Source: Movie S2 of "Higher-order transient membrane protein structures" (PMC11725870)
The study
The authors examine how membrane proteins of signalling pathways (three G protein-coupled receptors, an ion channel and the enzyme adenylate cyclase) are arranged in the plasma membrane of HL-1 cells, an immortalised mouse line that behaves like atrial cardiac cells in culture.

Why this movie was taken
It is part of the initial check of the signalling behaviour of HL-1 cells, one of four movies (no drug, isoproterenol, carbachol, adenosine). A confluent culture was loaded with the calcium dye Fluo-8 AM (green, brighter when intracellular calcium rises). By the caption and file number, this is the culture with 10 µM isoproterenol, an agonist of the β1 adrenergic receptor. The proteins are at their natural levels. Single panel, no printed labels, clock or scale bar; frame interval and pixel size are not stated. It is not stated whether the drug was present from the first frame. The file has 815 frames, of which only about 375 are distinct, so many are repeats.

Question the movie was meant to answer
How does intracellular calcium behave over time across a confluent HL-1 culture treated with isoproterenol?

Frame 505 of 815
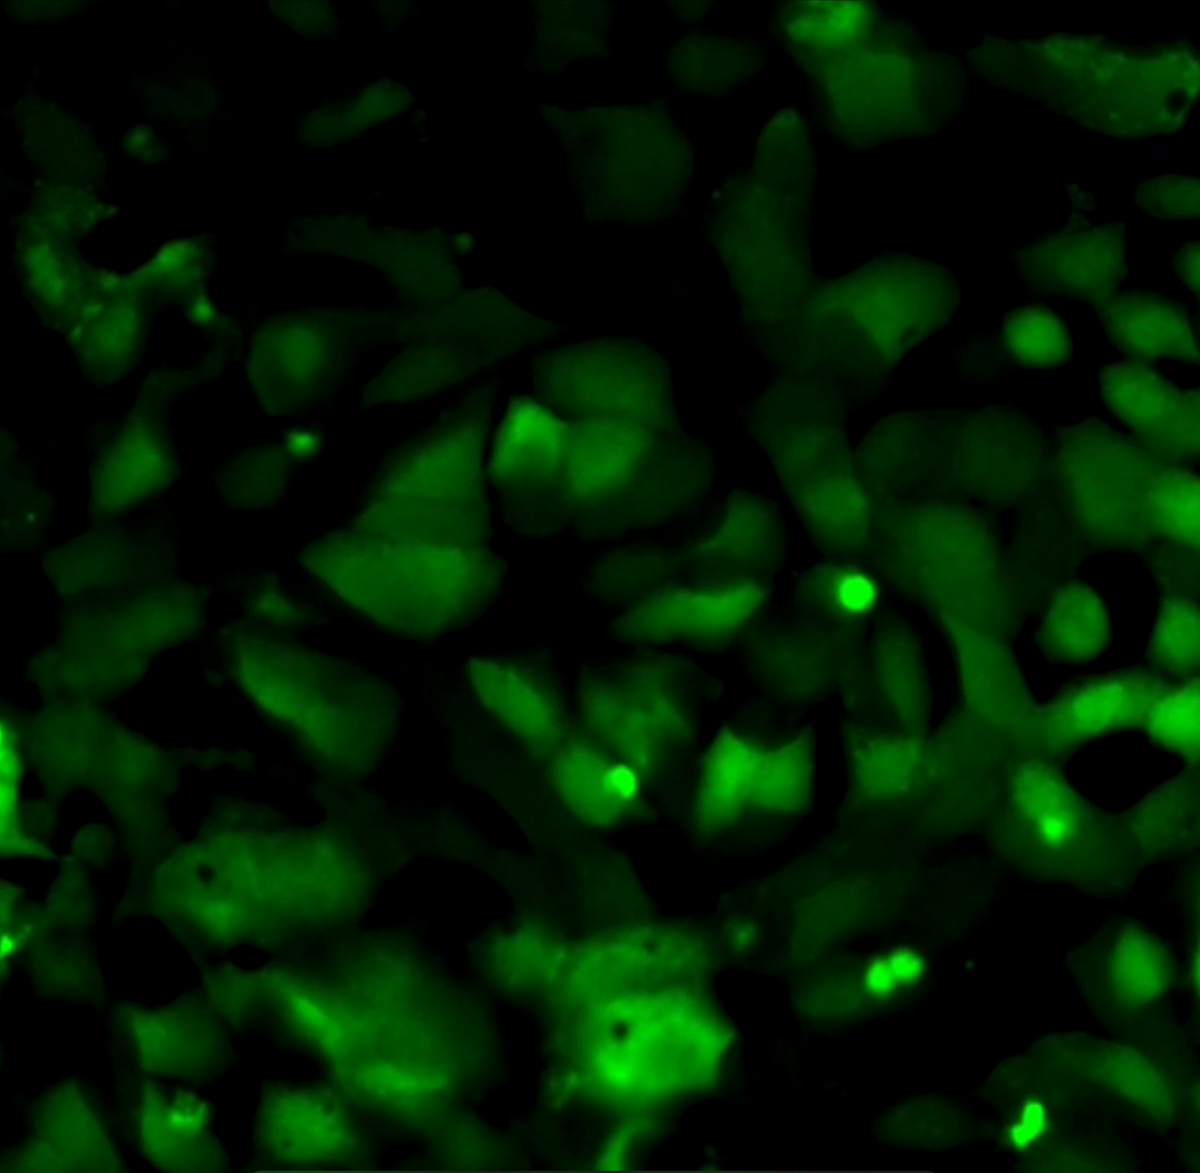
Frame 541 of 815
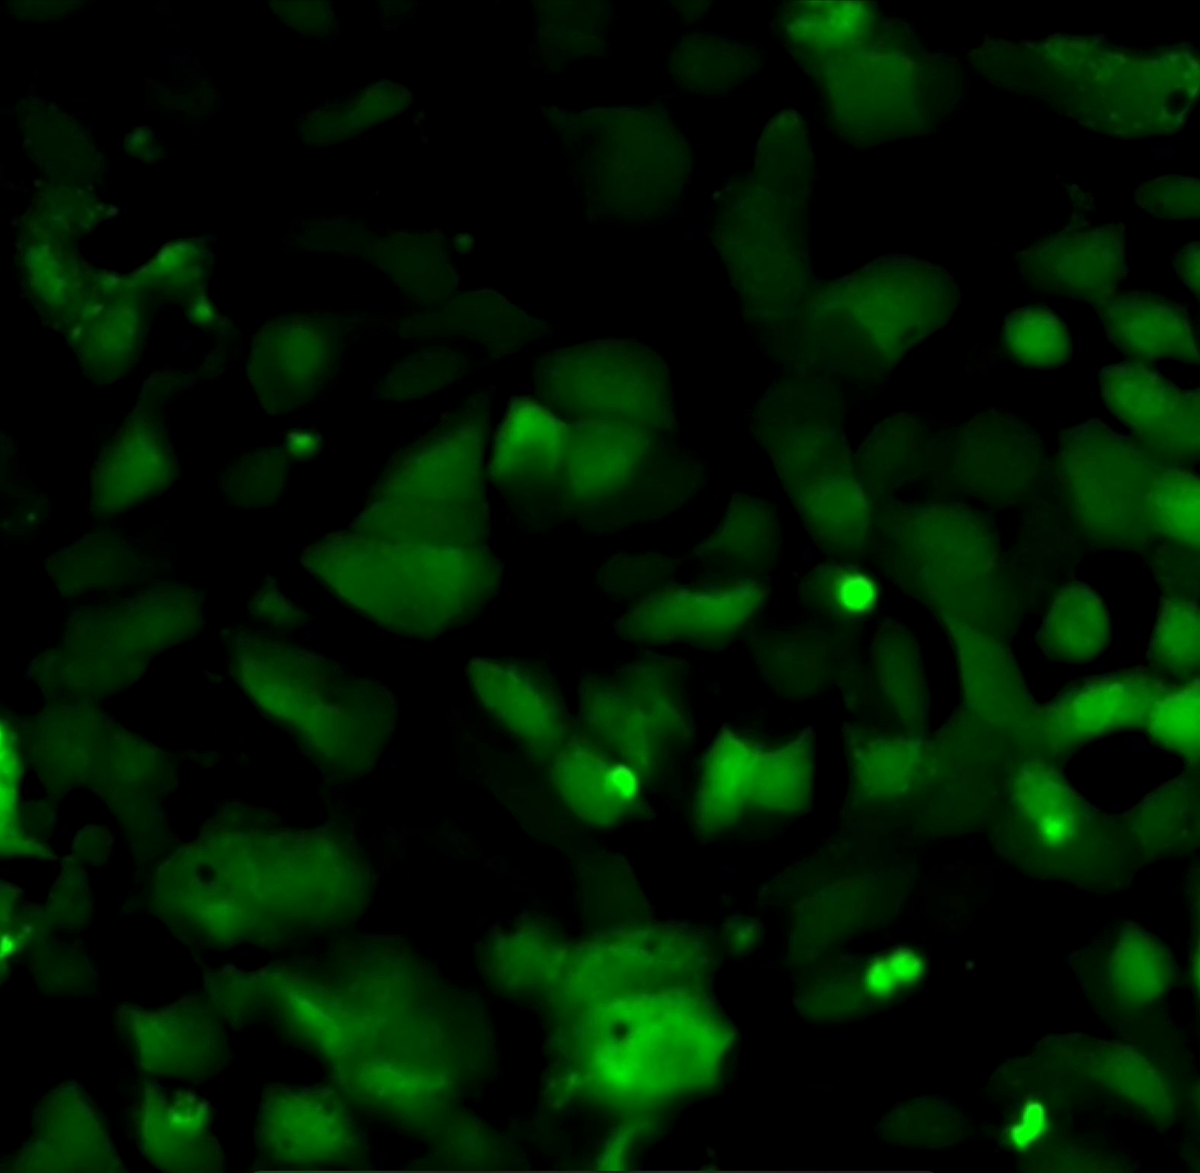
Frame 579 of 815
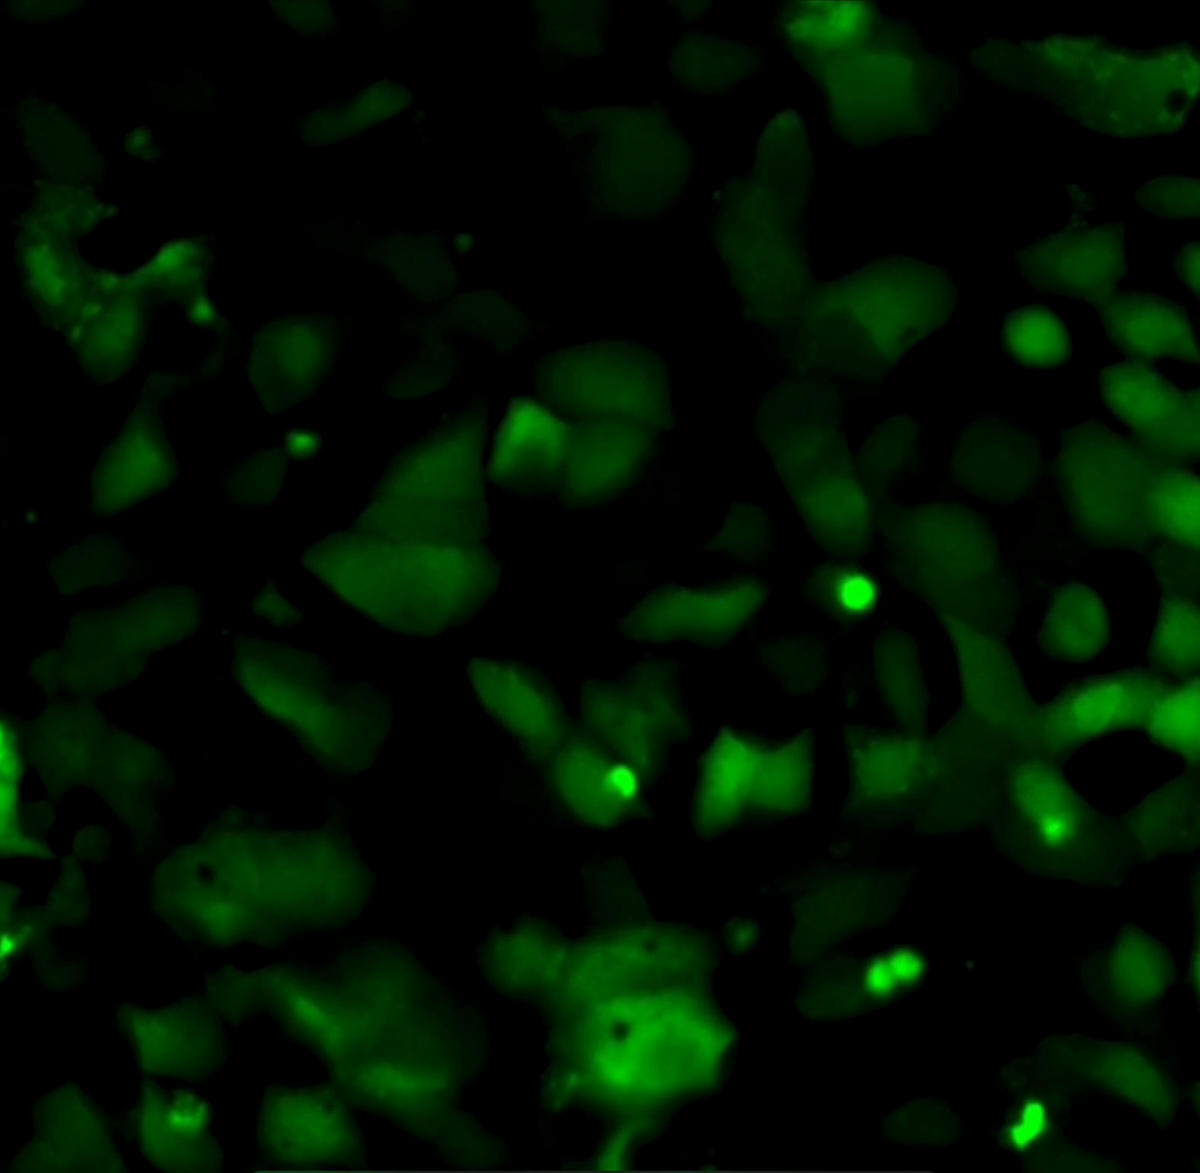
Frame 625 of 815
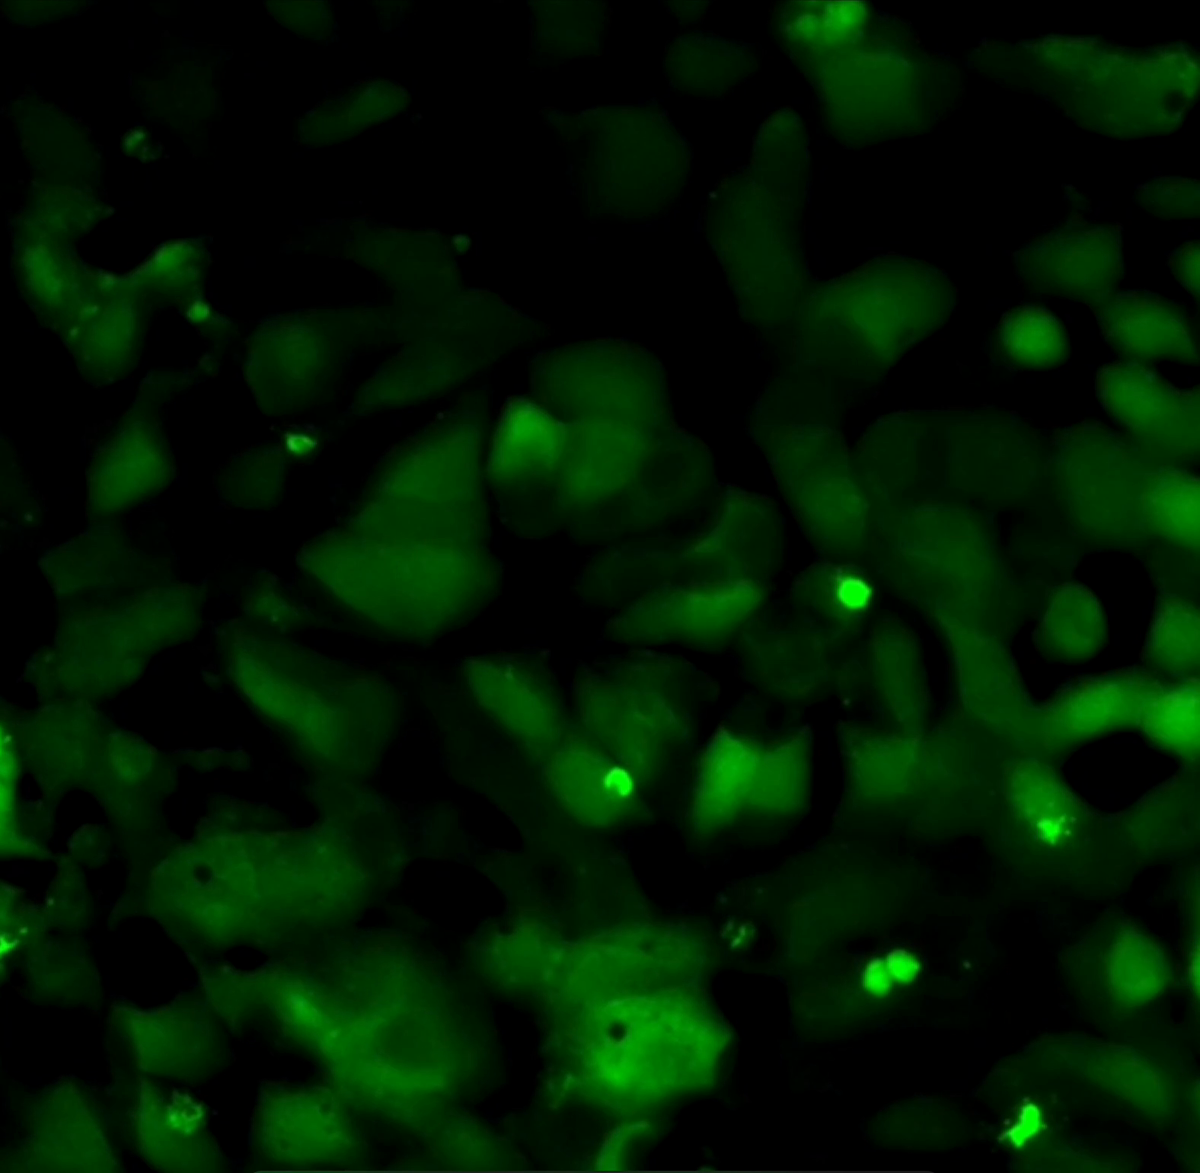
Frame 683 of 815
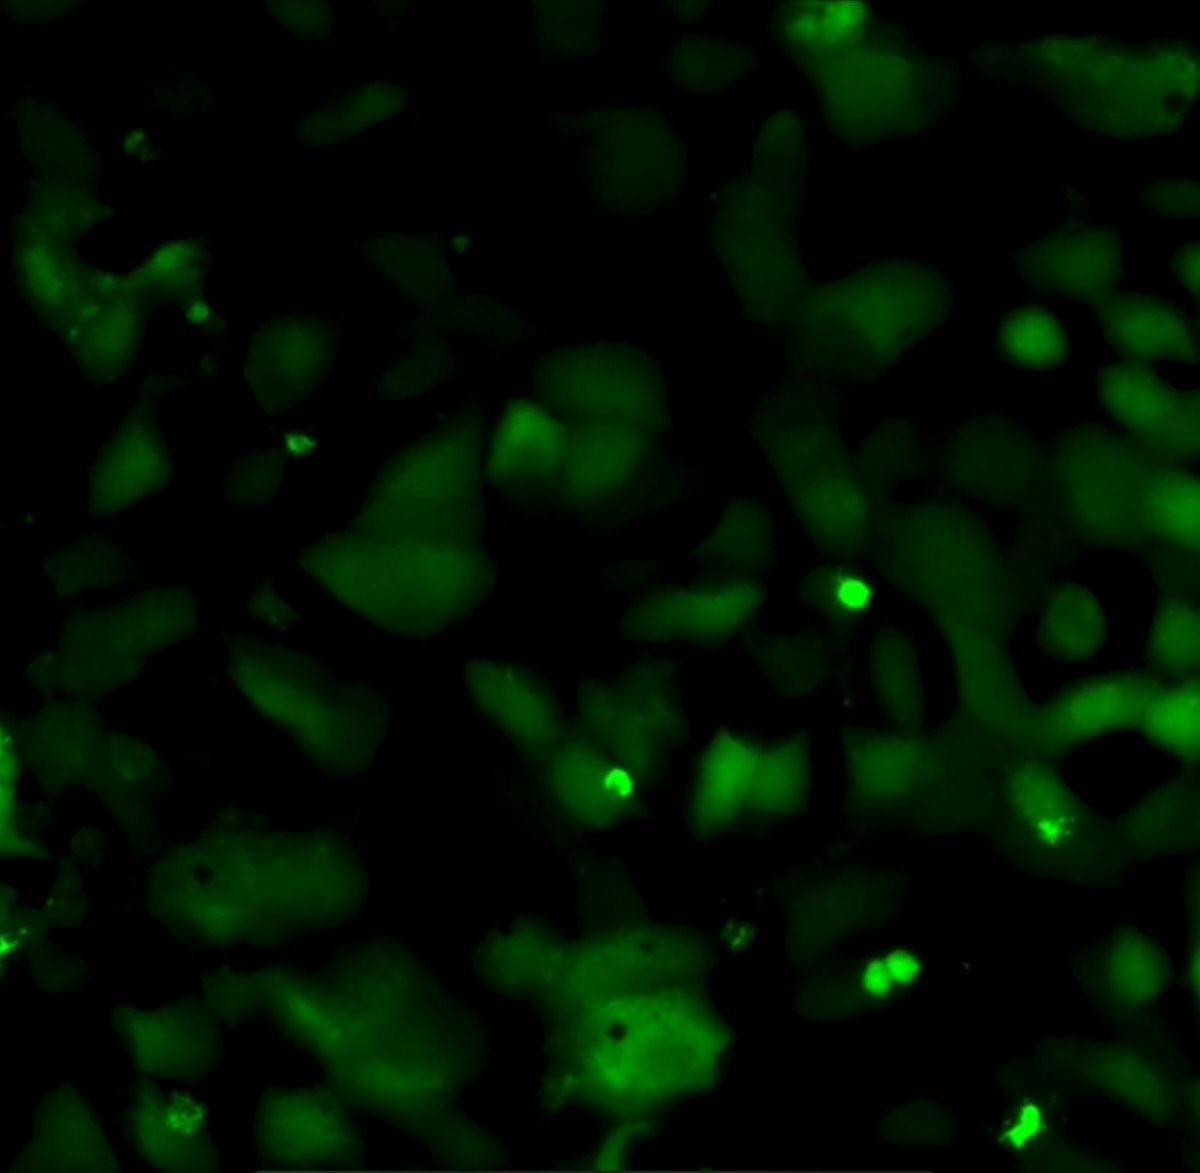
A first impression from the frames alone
The pause is longer than the cycle of the rhythm that follows, like escape from overdrive suppression. By the notes, nine waves come 52-59 frames apart. A gap of about 136 frames follows, then waves from a new direction about 78 and 76 frames apart. The sampled frames agree: 559-605 keep dimming, 625 is high, and 698 and 768 show the large thick cell rising before the rest. It is established that a fast cardiac pacemaker suppresses slower ones, and that the first escape beat after it stops comes later than the slower pacemaker's own cycle. A 136-78-76 sequence from a new direction has that form. The gap is about 2.4 early cycles, not close to 2 or 3. This argues against simple failed exit from an unchanged, still-running early clock. Inference: a dominant source failed and a suppressed one in the same sheet took over, still faster than most beats in the untreated culture.

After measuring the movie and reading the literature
One beat died at the edge mid-pause
In a sheet of cultured heart cells, an apparently silent pause between a fast and a slow calcium rhythm contains one faint on-time beat at the picture's edge, and counted from that beat the slower rhythm starts after about one of its own cycles, so the pause is no evidence of a pacemaker recovering from suppression.

HL-1 cells form an electrically coupled sheet in which the earliest group to fire drives the rest. The first reader saw nine quick calcium waves, a long gap, then slower waves from a new corner, and read the gap as overdrive suppression: a slow pacemaker, held down by a fast one, escaping late. The test this needs, pacing or a map of both sources, cannot be run on this movie. The timing alone can be checked.

The timing is right. Wave intervals are 54.5-57.6 frames (8 of 8), then 135.9, 80.8 and 75.7. Screen updates stay regular and calcium keeps falling at the same fractional rate, so no time is missing. The lower-right band is first or tied in 9 of 9 early waves and 0 of 3 late ones; the lower-left is first or tied in 3 of 3 late ones. Early direction already wandered.

The gap is not silent. At frame 529 patches along the bottom edge brighten and fade. After correcting image shift, two of three entry-side regions rise by 17-22 % of a normal beat, the third by 4 %, and the lower-left corner not at all. The early clock predicts 531.6. The measure finds 12 of 12 full waves; its only other rise is a flash near 727. I infer one more early beat whose wave failed to spread. Nothing is seen at the next slot, 587.

Counted from 529, the first lower-left onset (611) comes after 82 frames; the next cycles are 82 and 72. The mark of overdrive suppression, an escape clearly longer than the later cycle, is then gone. It could be rescued if the failed wave never reached the late source, and the missing lower-left response leaves this open, at about 0.1.

A further caution: at 609-611, as the first late wave appears, the whole image jumps about 2 px and stays displaced, and debris sharpens from about 590. Whatever moved the dish may have triggered that wave. Ended re-entry outside the field is also possible.

Untreated movie S1 also pauses (173 frames against 123-124), but direction and cycle return unchanged, a separate patch fires locally, and no on-time event appears at its entry side. So a pause does not need the drug, and the edge event is not a general feature.

The paper plots 13 regular isoproterenol cycles and mentions none of this. Pauses and shifting activation sites are known in rat monolayers (PMC4452796). This is one uncontrolled instance of a known kind: probably a failed beat (0.7) followed by an ordinary change of driver.

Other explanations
(a) Overdrive suppression (first reader). Needs an escape longer than the late cycle, counted from the last firing that reached the late source. Counted from 529 it is 82 against 82 and 72; with +/-4 sampling a small delay over 72 cannot be excluded. Survives only if the 529 event did not reach that source; the bottom-left corner shows no rise at 529, which leaves this open. 0.1.
(b) Disturbance of the dish, refocusing or solution change. FOR: jump at 609-611 in the same update as the first late wave, focus change from about 590, flash at 723; S1, S3 and S4 sampled every 18 frames show no such lasting multi-pixel jump. AGAINST: the 529 event comes before the clear changes, and the other two late waves have no like lasting jump. Trigger of wave 611: 0.35; cause of the whole change: 0.2.
(c) Re-entry outside the field that drifted and ended: fits the constant 55.8-frame cycle and wandering entry; no rotation seen. 0.2.
(d) Unchanged early clock with 2:1 block: late cycles 82 and 72 are not multiples of 55.8 and the entry side changes. 0.05.
(e) Missing frames: steady updates and unchanged decay. <0.03.
(These overlap; (b) and (c) can be true together with the best explanation.)

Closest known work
PMC4452796 (opened by keyword passages; nearest): neonatal rat cardiomyocyte monolayers. Same: spontaneous pauses (>3 s), changes of activation site within a recording, re-entry in some cultures, isoproterenol response. Differs: rat primary cells, 37 C; the passages read describe no partial wave inside a pause. Left as new: only one instance, in HL-1 cells, of an on-time edge event within a pause before a change of entry side. Not opened, seen only as search entries: PMC8178324 (clusters do not follow the overdrive rule), PMC9524168 (random ending of spiral waves in simulation). Seven searches gave no HL-1 report of this sequence; the search covers titles and abstracts only.

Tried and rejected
A global search for local rises in the pause was swamped by edge motion; replaced by edge bands, difference maps and shift-corrected ROIs. The excess map at 587 showed bright/dark pairs from motion over 14 % of pixels, more than at 529 (5.5 %), so that map alone does not decide; the entry-side mean does (1.01 at 529, 0.11 at 587, 0.06 in a control window). Seconds were not derived: frames repeat irregularly and a grey overlay lies at the bottom edge, as in a screen recording.

